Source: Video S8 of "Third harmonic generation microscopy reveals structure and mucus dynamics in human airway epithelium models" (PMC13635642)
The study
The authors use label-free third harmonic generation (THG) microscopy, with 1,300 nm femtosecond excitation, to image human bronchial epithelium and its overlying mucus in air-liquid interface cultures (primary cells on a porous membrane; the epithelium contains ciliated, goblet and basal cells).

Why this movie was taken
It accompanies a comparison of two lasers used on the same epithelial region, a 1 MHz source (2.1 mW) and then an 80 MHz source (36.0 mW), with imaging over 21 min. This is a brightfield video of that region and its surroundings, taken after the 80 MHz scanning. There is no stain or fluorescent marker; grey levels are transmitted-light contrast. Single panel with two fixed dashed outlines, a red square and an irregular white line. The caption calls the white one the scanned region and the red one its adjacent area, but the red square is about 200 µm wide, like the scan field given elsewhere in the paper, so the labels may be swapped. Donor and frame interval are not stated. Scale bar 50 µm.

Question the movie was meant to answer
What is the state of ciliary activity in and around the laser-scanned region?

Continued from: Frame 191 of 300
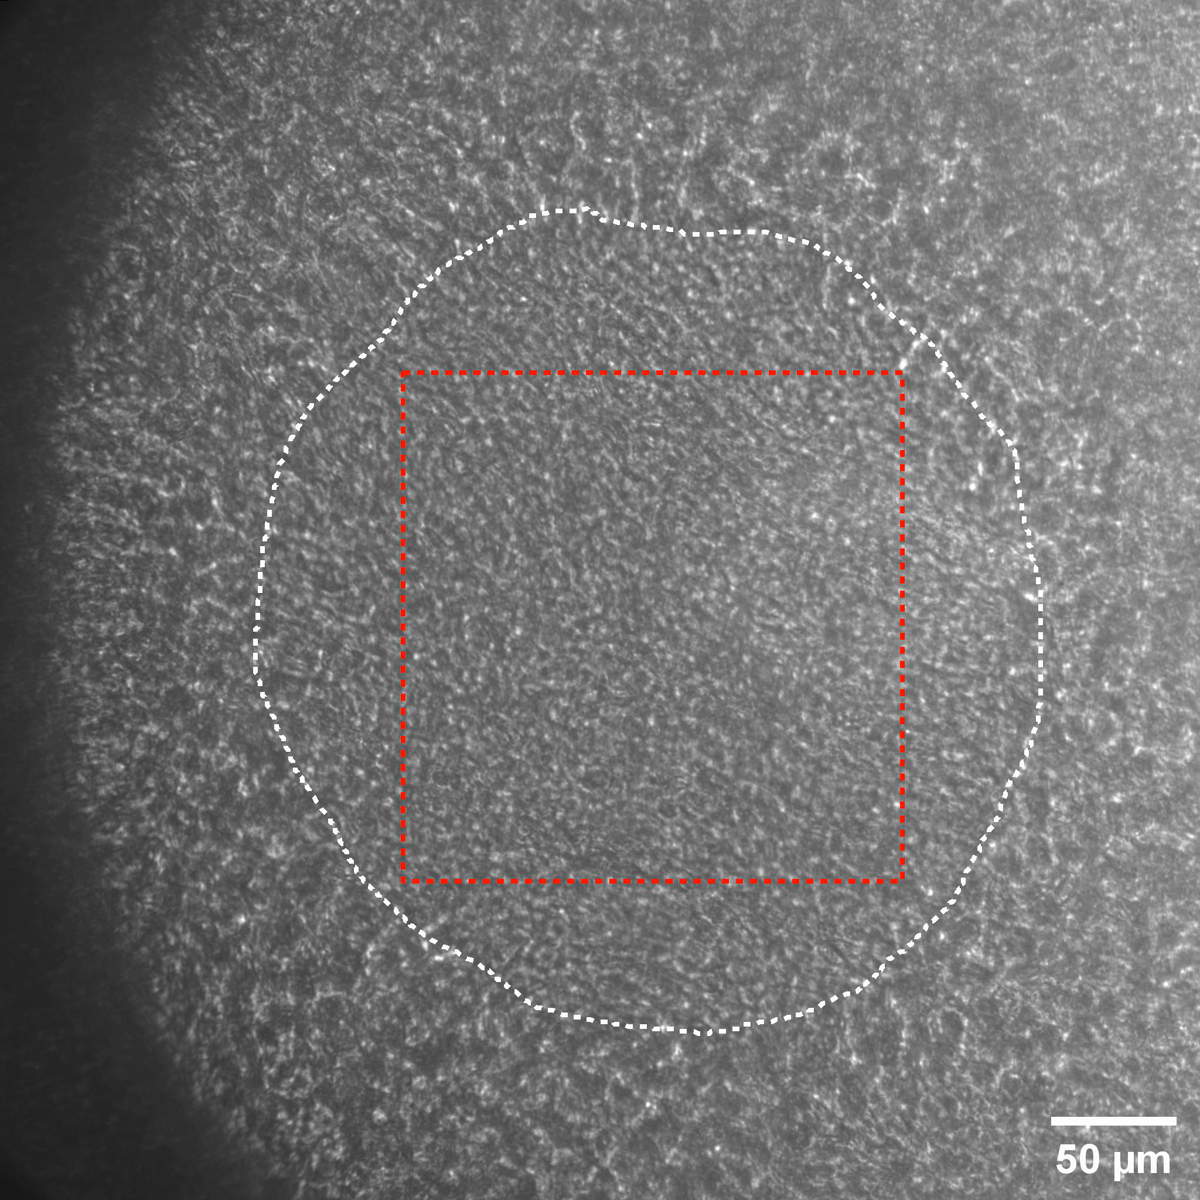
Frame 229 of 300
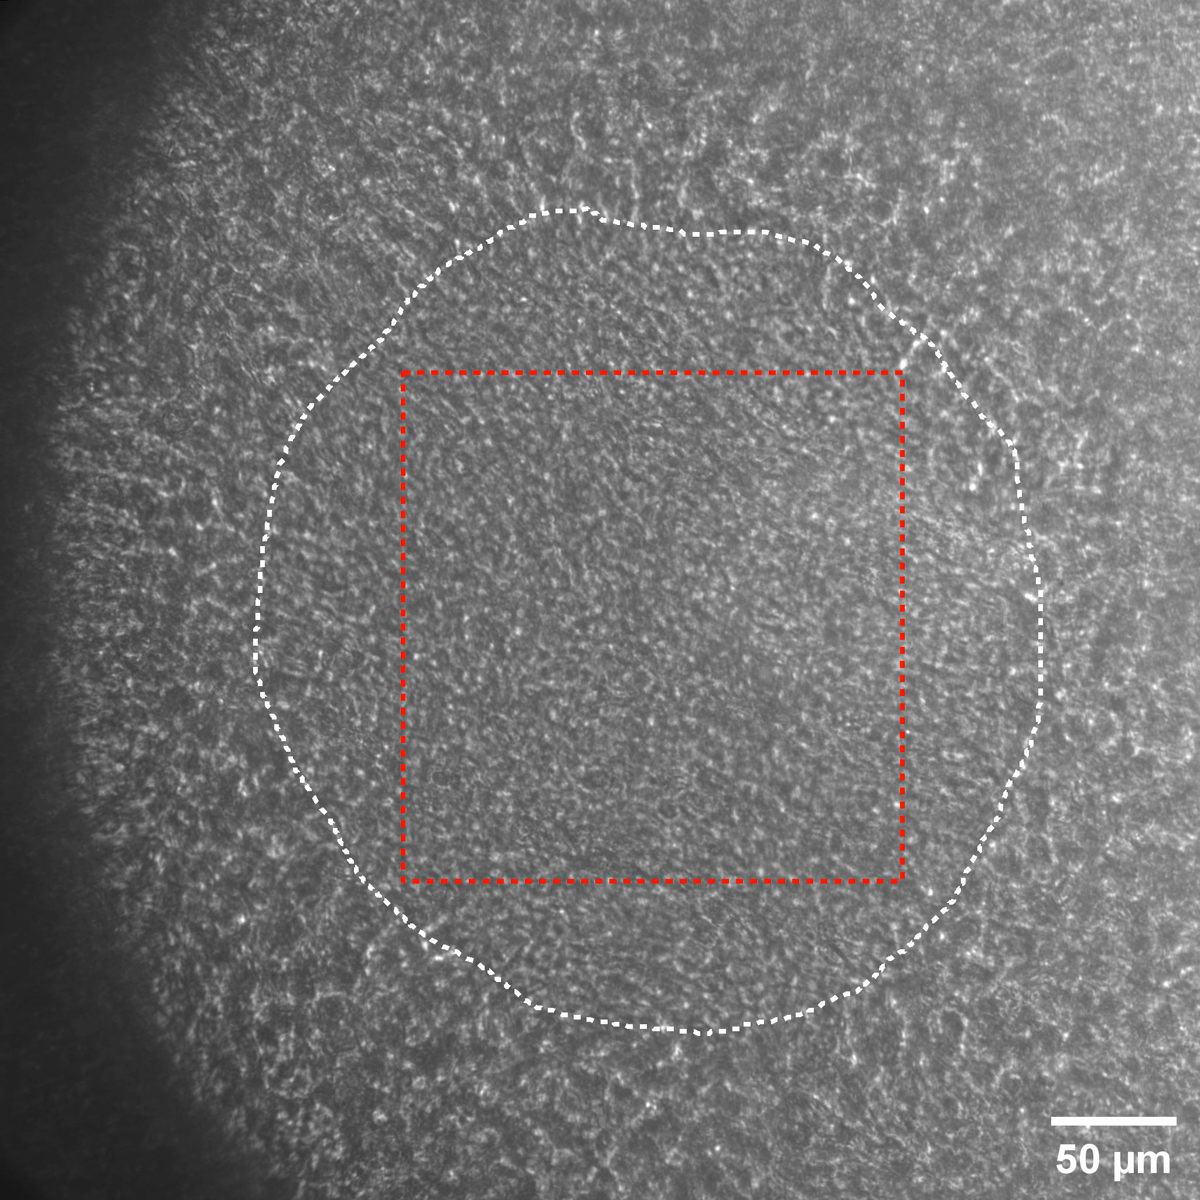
The beating cilia outside supply the clock the movie lacks. If their two-to-two-and-a-half-frame cycle is the true beat, the frames so far span roughly 100 strokes. Healthy human nasal cilia at room temperature have been reported at about 6–12 beats per second [PMC10527713], so only some 10–20 seconds have probably passed. Sampling this close to the beat could disguise a faster rhythm, so the estimate is rough, but cycles this regular would hardly survive sampling at intervals of minutes.

On that scale, the lack of change inside the outline says little about recovery or delayed death, which would usually need longer. It does rule out slow intermittent beating during this time, since no bout of strokes appears there.

The epithelium is otherwise unchanged: beating continues around the upper and right sides of the outline, the extension toward its lower left stays quiet, and no cell leaves the sheet.

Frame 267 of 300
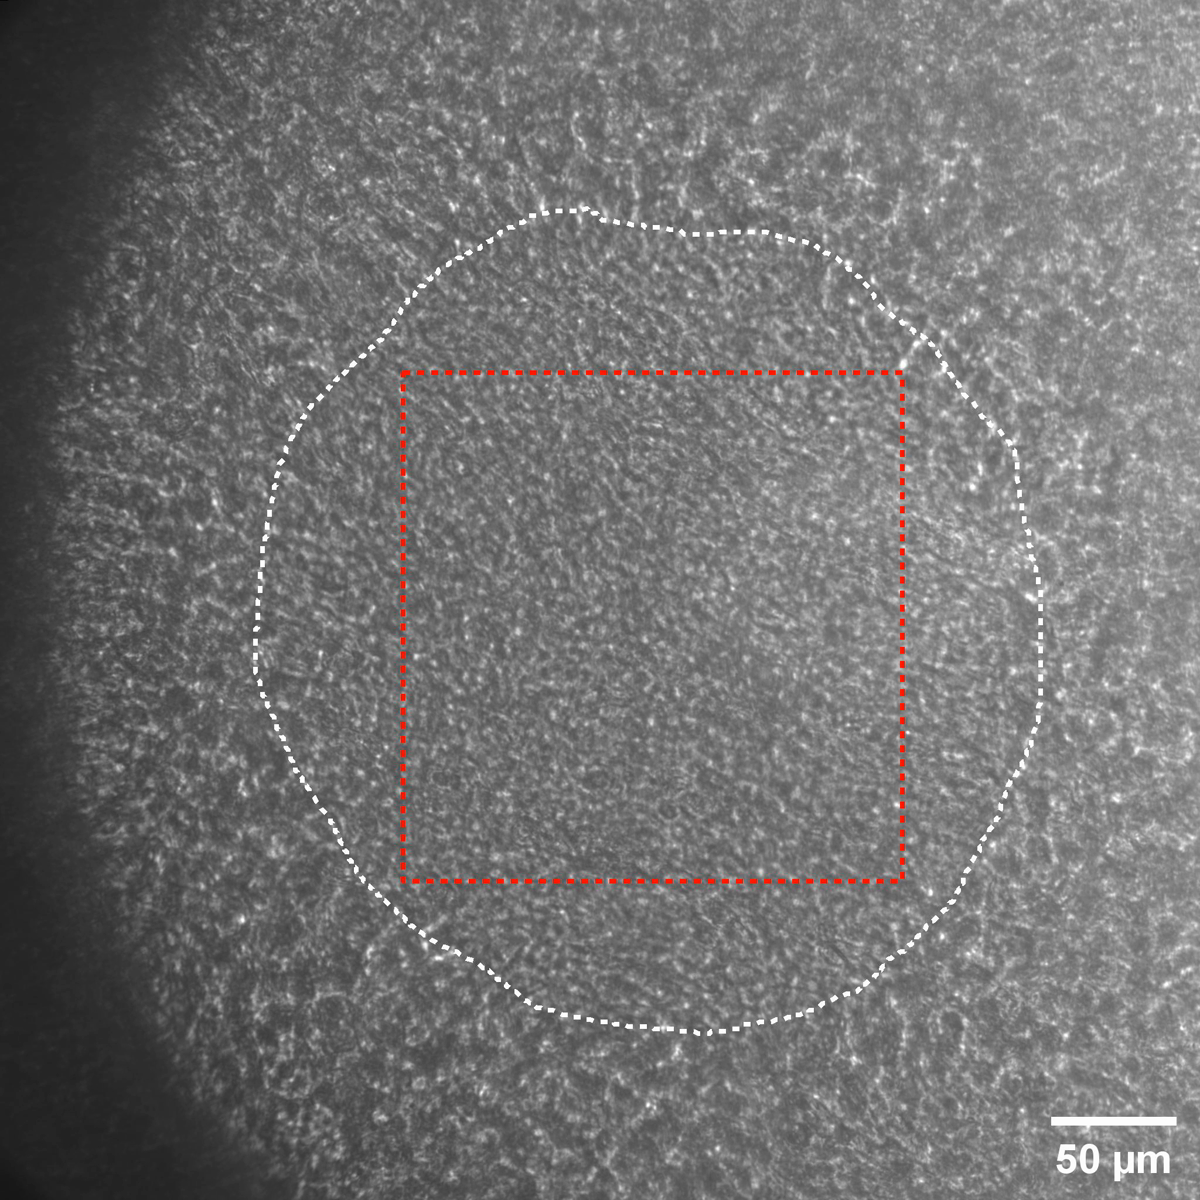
The boundary between beating and still cells again holds its place, and its shape bears on the cause. Above, to the right and at the upper left, beating begins within about 30 µm of the outline, so there the authors' line closely follows the loss of motility and stands well outside the 200 µm square. If the square was the scanned field, unscanned cells stopped too. Heat crosses 60 µm of water in tens of milliseconds, so minutes of scanning could warm such a margin, and drying mucus could spread the effect as well.

The still zone is not centred on the square, however. It reaches farther below and toward the lower left, beyond the outline, so its visible extent is about 0.1 square millimetre, more than twice the scan field. Simple diffusion from an even scan would not favour one side. Uneven mucus depth, mucus flow or an area already poor in beating cilia could.

No restart, shedding or visible mucus movement accompanies this.

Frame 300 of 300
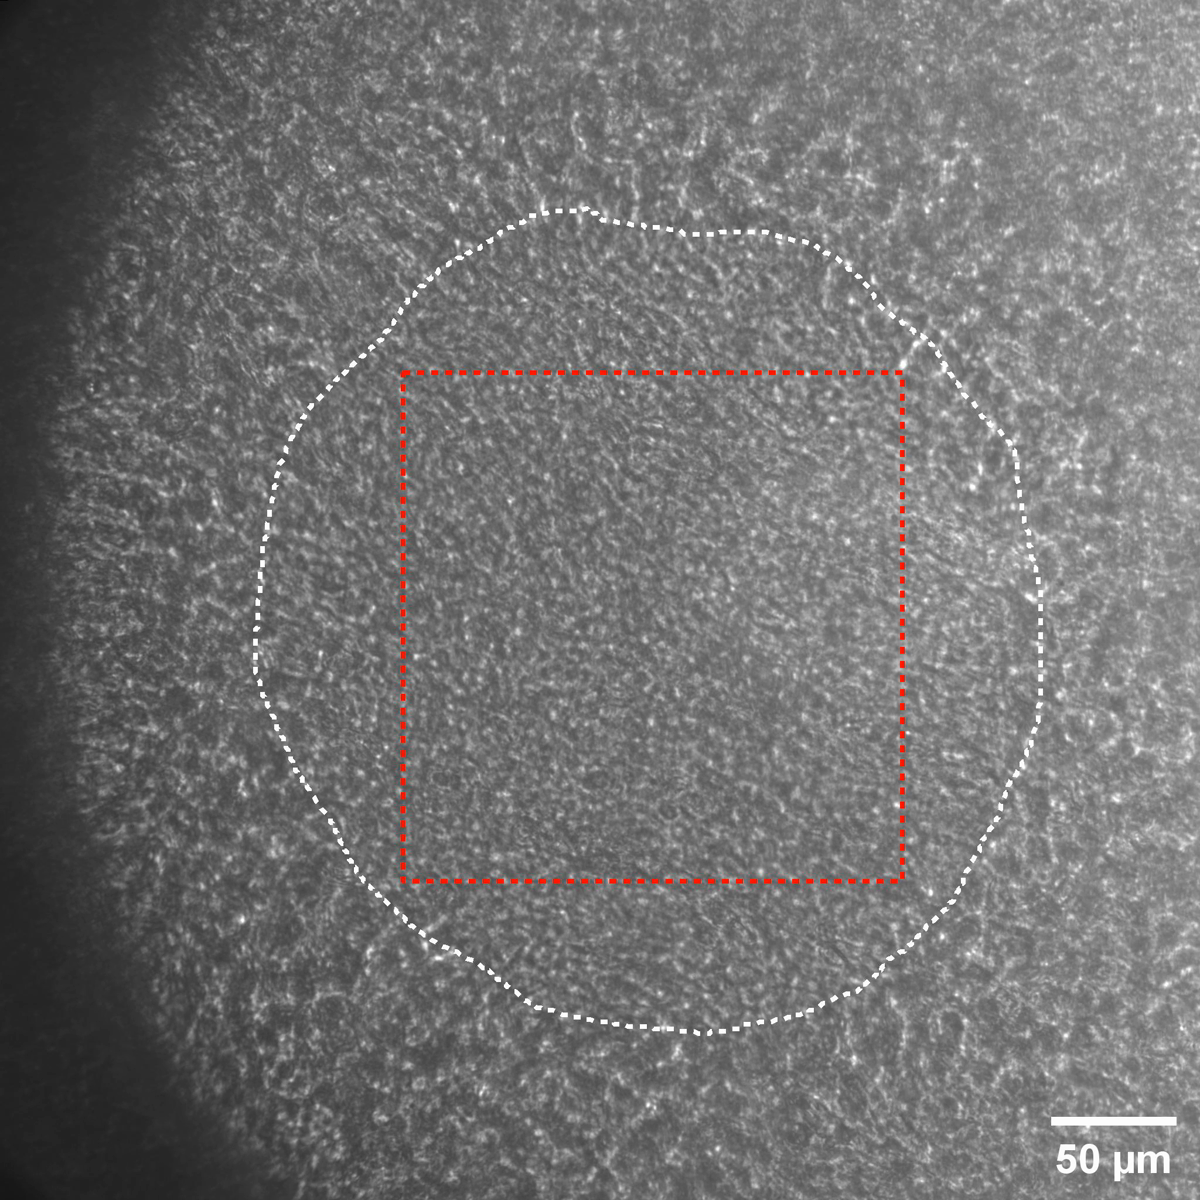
The epithelium ends the movie as it began: cilia beat around much of a patch in which they do not. To the last frame, strokes recur above, to the right and beyond the lower right of the outline, while the square and nearly all of the area inside the line remain without clear beating. The quiet extension toward the lower left also persists. Motility does not restart, and no cell is seen to leave the sheet.

The simplest reading is a local loss of ciliary motility, with stalled or absent cilia above cells still held in the sheet. Laser heating, with drying of the mucus, is the likely cause because beating neighbours surround much of the scanned area, but no pre-scan view confirms it.

Inside the square the fine texture has crept about a quarter of a micrometre over the whole movie, mostly in its first half, against about 0.1 µm in the beating surface to the right. This slow settling or focus drift is not ciliary motion.

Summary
In airway epithelium, multiciliated cells propel mucus secreted by goblet cells, while basal cells renew the sheet. Each cilium bends as ATP-fuelled dynein slides its microtubules, normally around ten times per second, so beating can fail while cell bodies and junctions still hold.

This culture shows both states side by side. From the first frames to frame 300, cilia beat above, to the right and beyond the lower right of the white outline, as bright points cycling every two to two and a half frames. Inside the outline frame-to-frame change is several times smaller, with no clear beating except a faint fluctuation in the margin nearest the beating cells. The still zone also runs 60–80 µm past the outline below and toward its lower left. Neither state changes, no cell is shed, and mucus transport cannot be judged. The texture in the square creeps only about a quarter of a micrometre. If the apparent beat is the true one, the movie covers about 130 strokes, probably some 10–25 seconds.

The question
Ciliary activity is absent or nearly so inside the outline, including the square, and vigorous around much of it. Of the lit surface outside, away from the left and lower left, about 85% changes clearly between frames, against only a few per cent inside; this holds in every part of the movie. Focus and texture do not explain it, because the still surface has sharp detail. The line is not the whole boundary, since cells beyond its lower left are also still. Beating neighbours make a local effect of the scan likely, but without a pre-scan view the movie cannot prove the laser caused it, or show whether it is reversible or whether cilia are stalled or lost.

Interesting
1. The still zone is lopsided: beating resumes within about 30 µm of the outline above and to the right, but only after 60–80 µm toward the lower left. Heat spreading from an even scan should be symmetrical, so mucus depth, flow or an already cilia-poor area may matter. Confidence is high for the shape, low for the cause. Map beating before and after scanning, and shift the scan to see whether the zone follows.

2. Drying may contribute as well as heat. In the companion recording, the layer above the epithelium thinned by about two fifths under 80 MHz scanning, not under 1 MHz. In mouse brain, 100 mW at 1,320 nm for 20 min gave no detectable tissue response [PMC7028383], though perfused tissue a millimetre deep loses heat differently from a culture facing air. Hypertonic salt alone can stop airway cilia [PMC6052543]. Confidence is moderate. Scan in saturated humidity, or add isotonic fluid afterwards and look for recovery.

3. The streaks inside share local directions across many cell widths, notably near the square's right side. They could be cilia stopped along a shared planar polarity, or mucus strands. Confidence is low. Wash off mucus, then stain acetylated tubulin and basal feet, with a viability dye and ZO-1, to separate stalled cilia, lost cilia and dead cells still attached.

